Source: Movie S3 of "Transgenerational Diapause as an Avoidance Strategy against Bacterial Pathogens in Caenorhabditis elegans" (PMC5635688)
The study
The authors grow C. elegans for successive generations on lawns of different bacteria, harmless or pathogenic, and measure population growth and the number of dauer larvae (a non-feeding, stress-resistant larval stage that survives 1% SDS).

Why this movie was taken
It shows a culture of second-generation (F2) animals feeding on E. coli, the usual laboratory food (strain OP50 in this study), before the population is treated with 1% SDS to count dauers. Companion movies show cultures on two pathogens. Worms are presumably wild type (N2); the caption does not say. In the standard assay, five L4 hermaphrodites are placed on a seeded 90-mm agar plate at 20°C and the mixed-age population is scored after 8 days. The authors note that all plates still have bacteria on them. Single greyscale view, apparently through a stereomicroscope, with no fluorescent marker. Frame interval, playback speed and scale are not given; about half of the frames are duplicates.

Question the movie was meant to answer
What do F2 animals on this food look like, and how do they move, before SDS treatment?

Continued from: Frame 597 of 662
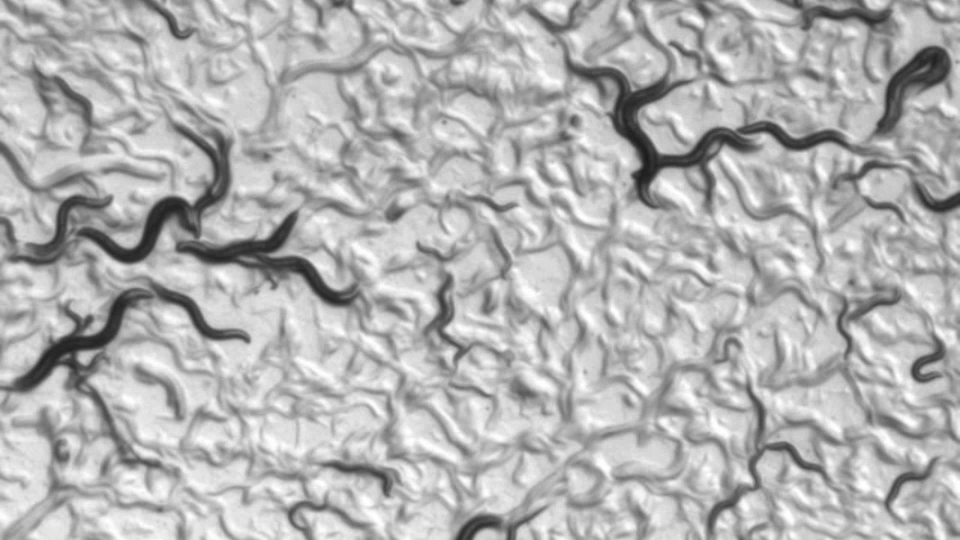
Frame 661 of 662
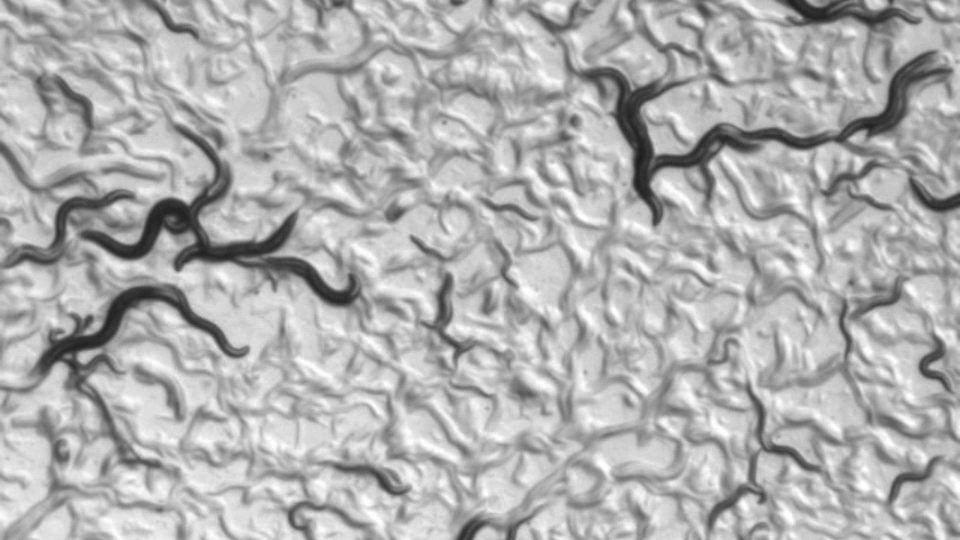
Deep turning continues alongside crawling. The junction worm's dark end and mid-body stay fixed while its pale end curls steadily into a tight coil against its own body. Sustained contraction on one side probably drives this. In other work, long reversals often end in a deep ventral turn (PMC3614513), so the sequence favours the pale end being a head, but no new heading follows here. At upper right, the turning worm does take one: its leading tip crawls on past its partner's end until it reaches the neighbouring thick worm, while its rear slides around the loop, which opens and leaves pale grooves behind. This completes what is probably an omega turn, though the partner in the same curve hides part of it.

The left-edge worm draws its rear fully into view, leaving a pale groove, and glides along the smaller worm, whose far tip bends down and then hooks. The thin worm beside the junction advances across to touch the neighbour.

Overall, this population moves without visible prodding, mixing local searching, travel and turning; appearance and movement alone still cannot reveal which thin animals are dauers, which SDS survival would test.

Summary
This is a mixed-size C. elegans population living on a bacterial lawn. Each worm crawls by passing dorsal-ventral bends along its body-wall muscle, and from other work, neural circuits tune this movement to food, touch and crowding. At frame 1, about ten thick worms, probably adults or late larvae, lie among many thin ones on a heavily furrowed surface.

Through about frame 207, most thick worms stay local, sweeping their ends and sliding short distances, which is compatible with dwelling on food; one crawls out at the right edge by about frame 123. Travel later becomes somewhat more obvious, partly because new animals enter. The thick junction worm at left leads with its dark end from the second half of frames 207–291, nearly stops by 447, and resumes by 531. It stops again by 597, then coils its pale end by 661. The upper right-edge worm backs up (363–447), loops its leading end (447–531) and leaves on nearly the opposite heading by 661, probably an omega turn. Thin worms rebend or crawl intermittently. Feeding, pheromone signalling and dauer entry are not visible.

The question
The movie answers the question partly. These F2 animals are mixed in size and active without visible prodding. Thick worms are dark and opaque, as expected of animals with full guts and stores, though opacity does not prove good feeding. They mix local bending (frames 159–189) with crawling (363–447 and 531–661) and deep turns (447–661), and individuals differ at any moment. Nothing suggests general paralysis.

Frame 1 shows thin worms throughout the field, but neither shape nor movement identifies dauers. The movie gives no dauer count, real speed or feeding rate. In the companion movies, the S. Typhimurium field is packed with thin, pale worms tangled together, while the P. aeruginosa field holds mostly thick worms; animals move in both. These are single fields of unstated scale, so they cannot establish a diet effect. In other work, both pathogens induce dauers after two generations while OP50 does not (PMC7512553).

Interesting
1. Thick worms repeatedly touch, overlap or glide along one another without clear withdrawal. At upper right, one crawls along another's flank (207–363) and then shares its curve. This could reflect crowding, shared tracks or food patches, mating or weak aggregation. Contact is certain; attraction is a guess. Compare contact durations with randomised positions, at several densities and food levels, and in npr-1 mutants, which aggregate.

2. Two thick worms slide one way and then bend a pale end deeply. The right-edge worm takes a new heading; the junction worm only coils. Both fit a reversal followed by an omega turn, possibly a switch from dwelling to searching as local food thins. Confidence is moderate for the first and lower for the second because head and tail are uncertain. Film at higher magnification to locate the pharynx, with timing and labelled bacteria.

3. A thin curved form at lower left changes no more than the empty tracks throughout, while other thin worms rebend. It could be a resting dauer, a moulting larva, a dead worm or merely a track. The stillness is clear, but its identity is not. Touch it gently, check pumping and dauer alae, then test SDS survival.

